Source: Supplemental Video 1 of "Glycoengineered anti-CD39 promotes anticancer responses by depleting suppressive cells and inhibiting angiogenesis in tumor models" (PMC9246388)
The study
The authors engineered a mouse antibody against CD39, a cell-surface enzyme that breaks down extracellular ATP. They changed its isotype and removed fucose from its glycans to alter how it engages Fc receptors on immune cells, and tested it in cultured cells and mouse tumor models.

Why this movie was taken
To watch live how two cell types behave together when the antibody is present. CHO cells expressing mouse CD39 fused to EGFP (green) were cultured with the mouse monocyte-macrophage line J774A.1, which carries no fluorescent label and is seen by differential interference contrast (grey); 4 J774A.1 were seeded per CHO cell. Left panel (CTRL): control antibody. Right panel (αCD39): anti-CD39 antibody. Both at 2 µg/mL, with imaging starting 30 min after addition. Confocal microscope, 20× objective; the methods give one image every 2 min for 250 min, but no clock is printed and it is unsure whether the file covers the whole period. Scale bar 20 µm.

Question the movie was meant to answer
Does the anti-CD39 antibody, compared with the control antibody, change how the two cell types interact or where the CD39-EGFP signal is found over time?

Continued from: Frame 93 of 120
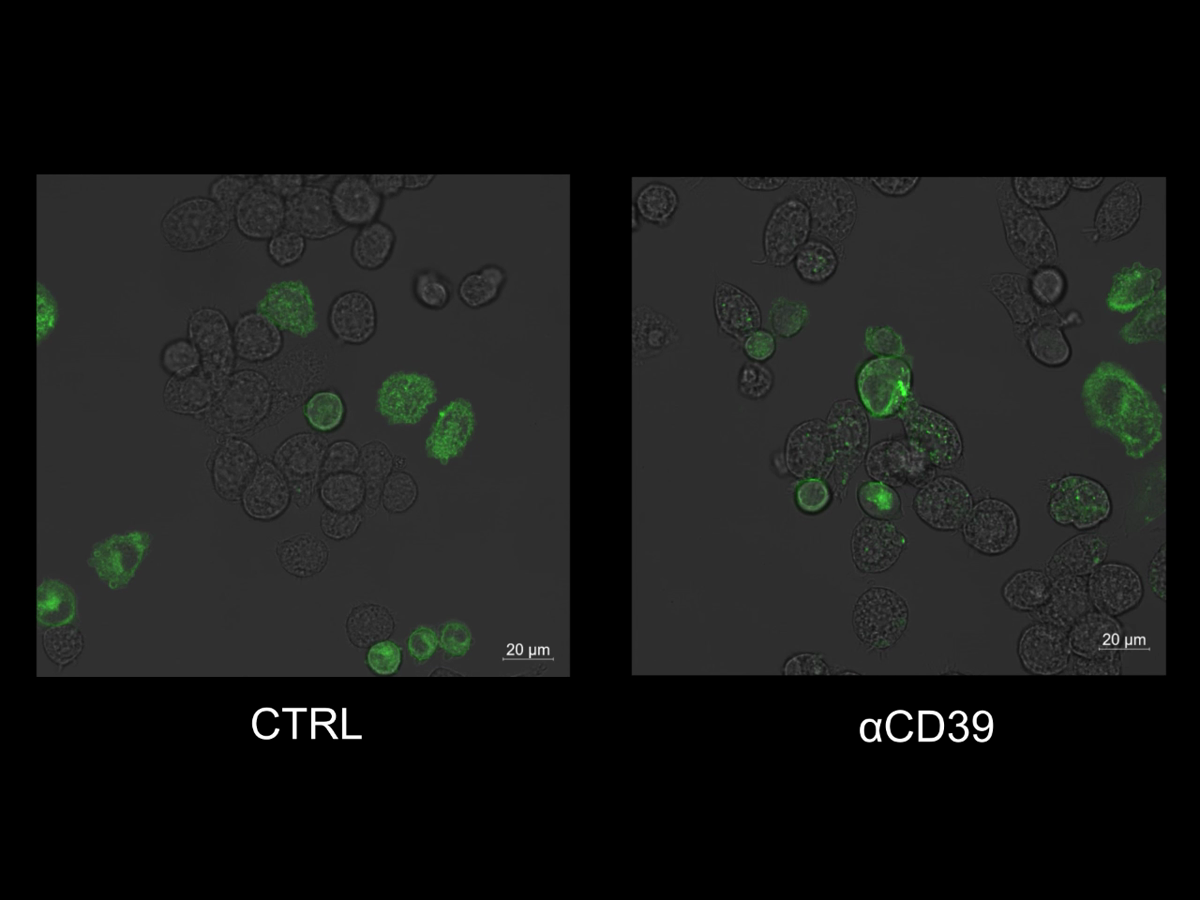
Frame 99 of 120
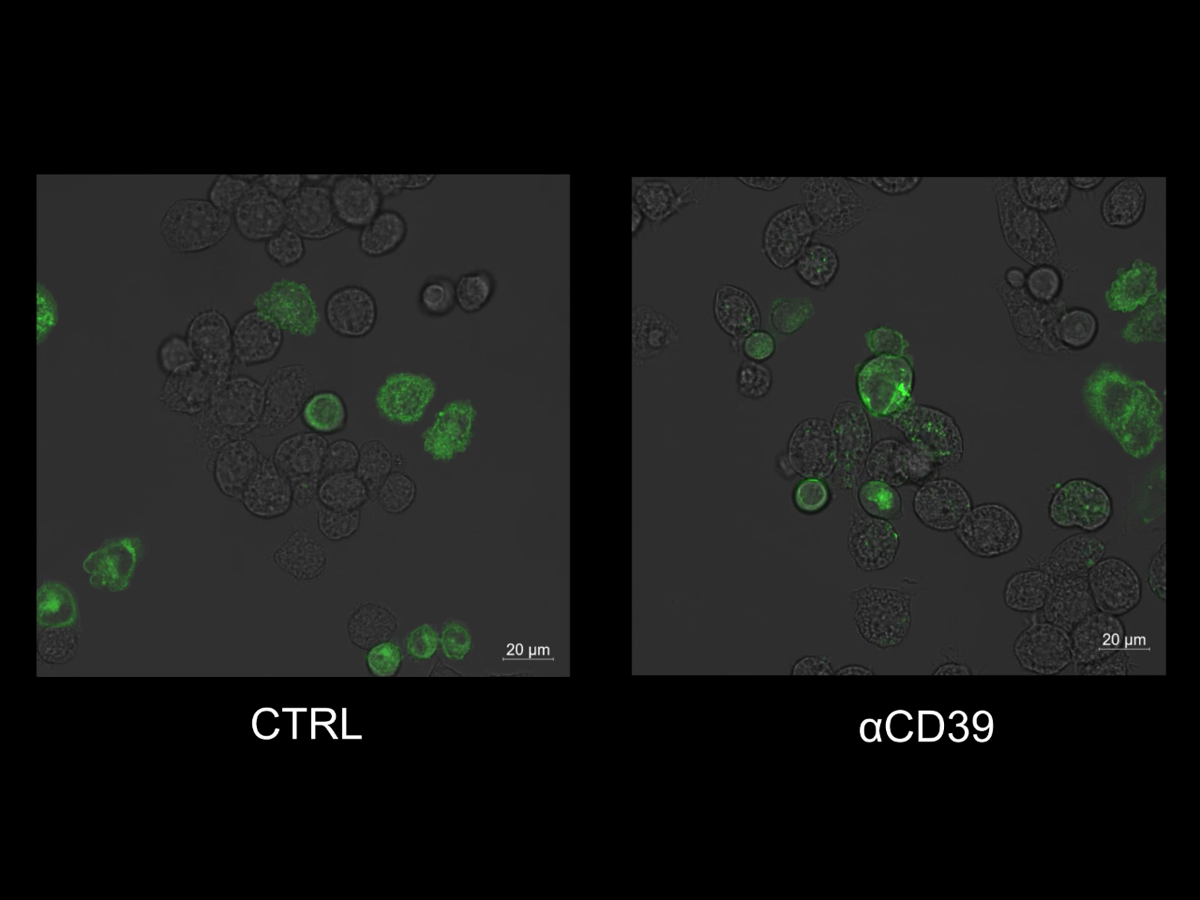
With anti-CD39, the flanking macrophage holds its contact with the central CHO cell and keeps its captured cargo, with no further net gain. It has broadened toward the contact, and its CD39-EGFP dots now gather mostly in its middle, as expected if endosomes are carried inward. On the CHO cell, gathered CD39 spreads from a compact patch into a patch plus a long oblique streak. The earlier shortening was therefore probably rearrangement, not lasting removal. No piece is seen crossing, and the CHO cell stays whole.

The macrophage on the other flank shortens only slightly; its tail, still lined with dots, remains near the two small CHO cells. The isolated speckled cell loses most of its lobes while staying loaded. On the CHO cell without macrophage contact, the bright marginal patch has now dispersed, whereas the small round CHO cell keeps its cap under the macrophage.

With control antibody, a CHO cell reshapes and its margin brightens without a macrophage attached, while macrophages touching CHO cells remain essentially dark.

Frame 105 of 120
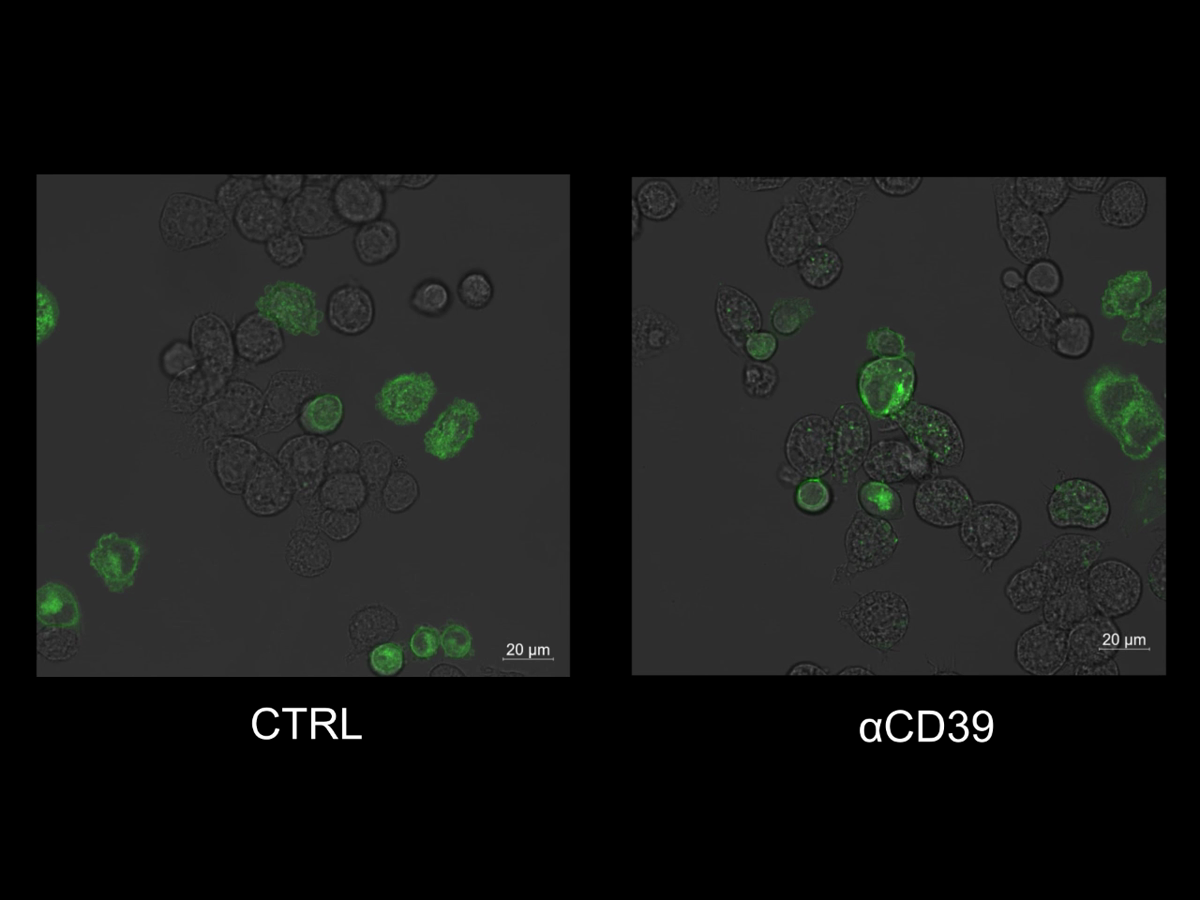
With anti-CD39, captured CD39 now spreads through more of the flanking macrophage while its contact with the central CHO cell persists. The macrophage's CD39-EGFP dots, recently gathered in its middle, extend from near the contact toward its far end. This fits endosomes dispersing, perhaps with some new uptake. On the CHO cell, the patch and oblique streak merge into a broader band along the facing flank, so gathered CD39 is again rearranging rather than visibly running out. No piece is seen crossing, and the CHO cell stays whole.

The small round CHO cell, now only about 15 µm across, draws its CD39 cap into a thick bright bar against the macrophage that holds it, more than twice as bright as its far rim. The other flanking macrophage stays elongated with dots to the end of its tail. The isolated speckled cell flattens along one side and keeps its cargo. A sharper internal boundary suggests that the "large CHO cell" of earlier notes is probably two adjoining cells; both remain labelled.

With control antibody, a macrophage spreads against the smooth CHO cell yet stays essentially dark, again showing that contact alone does not produce visible transfer.

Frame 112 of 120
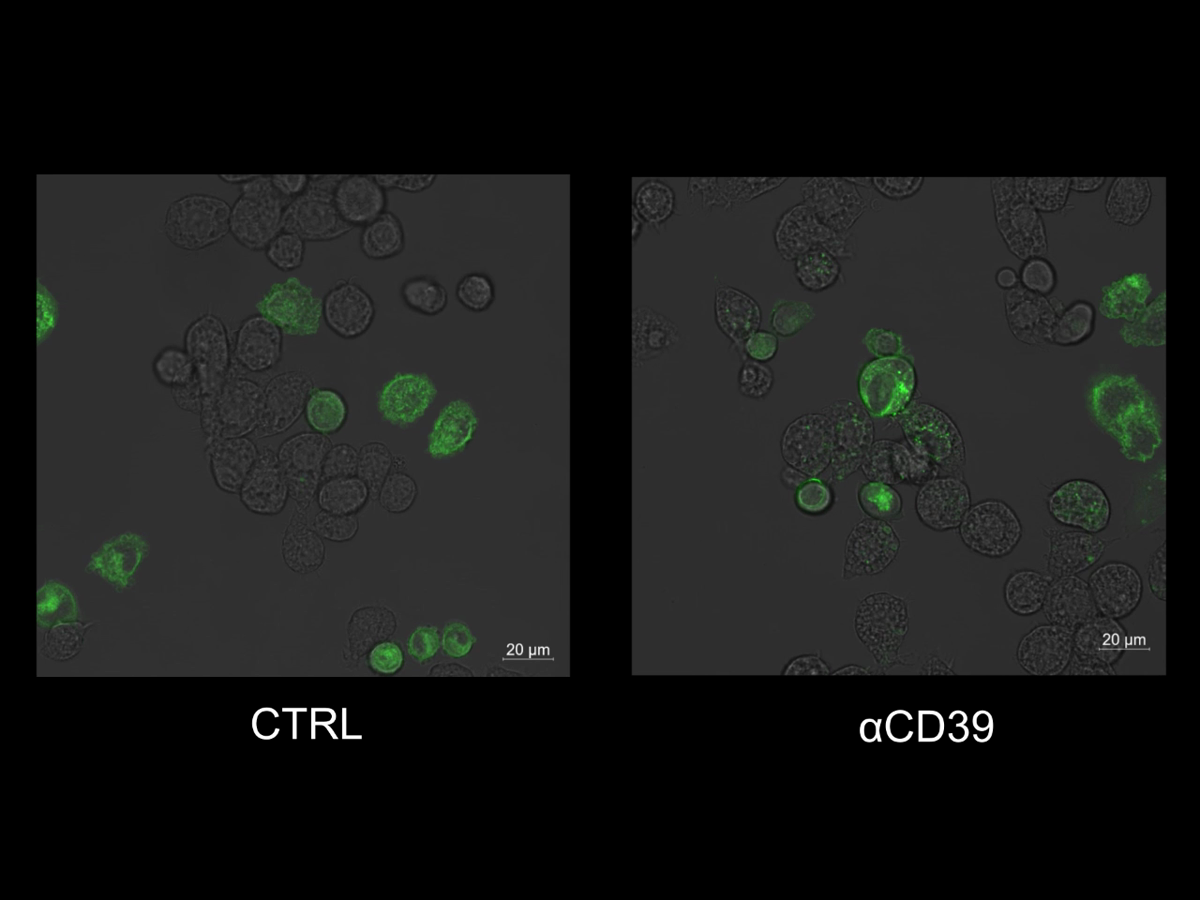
With anti-CD39, the flanking macrophage reorganises its captured CD39 rather than clearly gaining more. It stays on the central CHO cell with about the same footprint, and its CD39-EGFP dots, recently spread toward the far end, now form short chains on the contact-facing side and around a darker region, probably the nucleus. The outer cytoplasm is left nearly free of them. This fits endosomes collecting around the nucleus. The CHO cell keeps its thick band on the facing flank and beads along the lower edge by the macrophage. No piece is seen crossing, and the cell stays whole.

The small round CHO cell keeps a bright cap pressed against its macrophage. The isolated speckled cell becomes lopsided with fine projections but keeps its cargo. The macrophage below it spreads and retains a distinct CD39-EGFP spot, so cells away from bright CHO cells still carry material.

With control antibody, one CHO cell becomes pointed and the smooth one rounder, while neighbouring macrophages remain essentially dark.

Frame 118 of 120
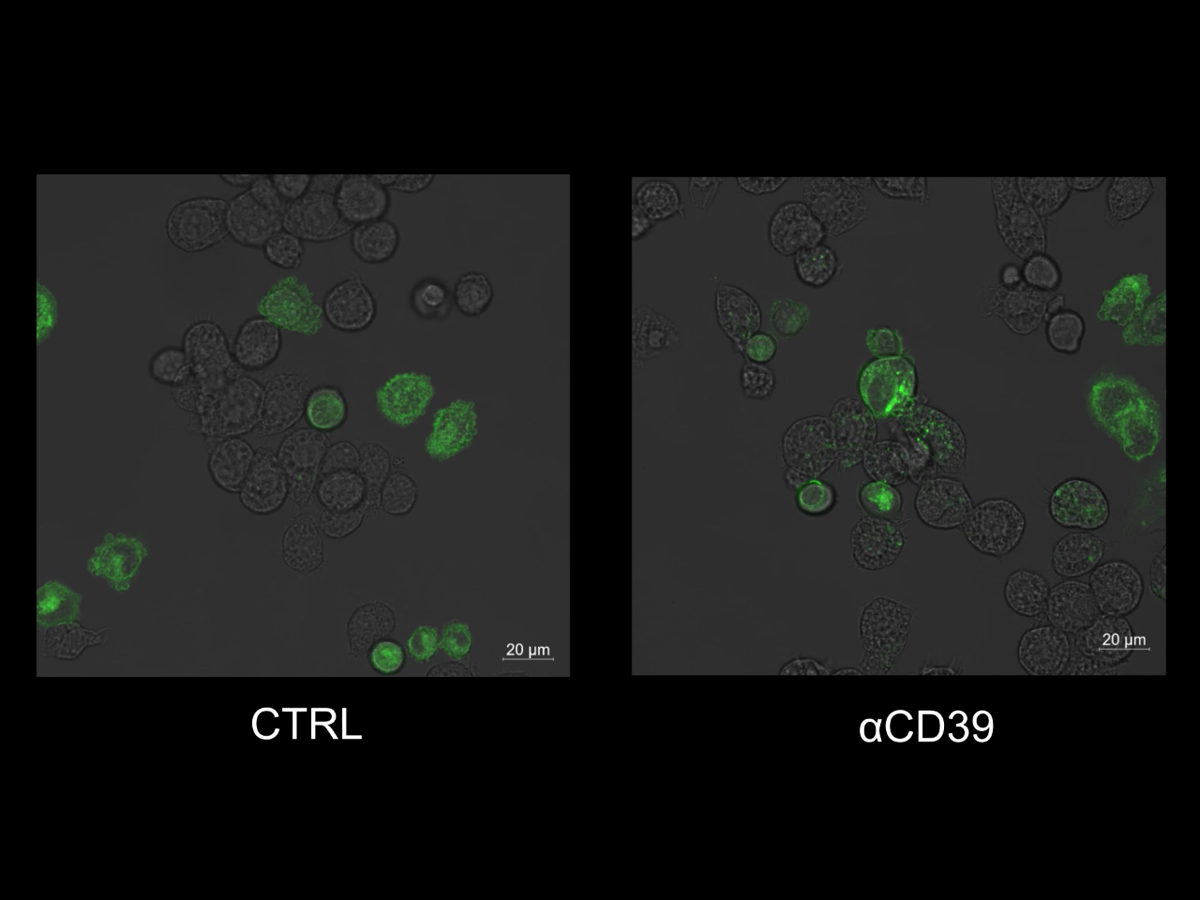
With anti-CD39, the flanking macrophage appears to renew its grip on the central CHO cell where CD39 is most concentrated. Its near end has become a frothy, ruffled edge with small ring-like outlines, some faintly carrying CD39-EGFP, while the CHO cell's band condenses into a thick bar beside it. This fits Fcγ receptor-driven membrane activity around antibody-bound CD39; macrophages also ruffle when they capture antibody-coated B cells (PMC3022012). The rings could be ruffles, vacuoles or membrane being taken up, and none is seen closing around a piece. Deeper in, the chains give way to scattered dots with a few bright ones, perhaps merging endosomes. The CHO cell stays whole.

The isolated speckled cell and the macrophage below it round up, both keeping cargo. The small round CHO cell ends with a bright cap under its macrophage and little more than half its starting area.

With control antibody, a CHO cell forms rounded blebs without visible transfer, and macrophages stay essentially dark apart from rare faint specks. Near the end, the contrast supports antibody-dependent transfer of CD39, most likely by nibbling. Some of it preceded imaging; the flanking macrophage then gained signal over about the first half of the movie and has held it since.

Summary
CHO cells carry CD39-EGFP on their surface. Bound anti-CD39 antibody presents its Fc portion to J774A.1 macrophages, whose Fcγ receptors probably grip it. At frame 1, about 30 min after antibody addition, several macrophages with anti-CD39 already held CD39-EGFP puncta, so transfer probably began before imaging. It also continued. The macrophage flanking the central CHO cell went from about 7 dots to about 20 and nearly doubled its signal per area by frame 63, then stayed level to the end as its dots dispersed, clustered and moved around the probable nucleus. A second macrophage pressed onto a round CHO cell by frame 9; a CD39 cap formed under it and it gained a few dots by frames 15–21. A third arrived empty at a dim CHO cell by frame 27, pulled out a labelled peak of CHO membrane as it left (frame 63), then carried two or three dots away (frames 69–75), which were no longer visible by frame 87. Macrophages away from bright CHO cells kept their cargo.

With control antibody, CHO cells blebbed and ruffled and macrophages touched them, yet macrophages stayed essentially dark: 0 or 1 spots outside CHO cells per image, against 11 to 40 with anti-CD39.

Each panel contains only 21 different images, each repeated for about six frames. If these span the stated 250 min they are about 12.5 min apart; at 2 min apart they would span only 40 min. A macrophage that moves roughly 18 µm in two images makes the longer interval more plausible, but times remain uncertain.

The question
The movie answers it largely. CD39-EGFP location differs clearly: macrophages contain puncta with anti-CD39 throughout, and three gained signal during imaging, whereas control macrophages touching CHO cells remain essentially dark. Interaction also changes in one well-resolved case: the round CHO cell's CD39 rim is even at frame 1 and about twice as bright under its macrophage as on the far side from frame 57 on, while a macrophage-touched round control CHO cell shows no lasting cap. The bright flank of the central CHO cell is weaker evidence, because it persisted when its macrophage nearly detached (frames 63–75) and an untouched CHO cell also formed a bright patch (frames 81–93). Whole CHO cells and small puncta favour trogocytosis over whole-cell phagocytosis. No fragment was seen being cut off, contact number and duration were not compared, only one plane and one field per condition are shown, and Fcγ receptor dependence is not tested.

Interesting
1. Macrophage-held small CHO cells with anti-CD39 shrink and lose signal in the imaged plane: the round one falls from about 283 to 161 µm² and loses nearly half its total CD39-EGFP, and the CHO pair together loses about 45%. The central and small bright CHO cells lose only about 6%, and control cells 4–23%. Brightness per area barely changes in the round cell and falls only modestly in the pair, so membrane may be lost with its CD39, but rounding up, cell death or a shift in height could do the same. Confidence is moderate. Z-stacks with membrane, volume and death dyes, comparing touched and untouched cells, would test it.

2. The initially empty macrophage dates transfer to its withdrawal rather than its long spread contact. Traction as the cells part may be what tears the membrane. Confidence is moderate: few dots, one event, one plane. Faster three-dimensional imaging of many separations, with and without blocking actin contraction, would test it.

3. Macrophages differ in load. An isolated cell, probably a macrophage, stays heavily speckled while nearby clustered cells hold little. This could reflect contact history, Fcγ receptor level or slow degradation. Confidence is high for the difference, low for the cause. Earlier imaging, a macrophage marker, receptor staining and an acid-stable tag would help, and Fc-silent antibody or receptor blockade would test the mechanism.

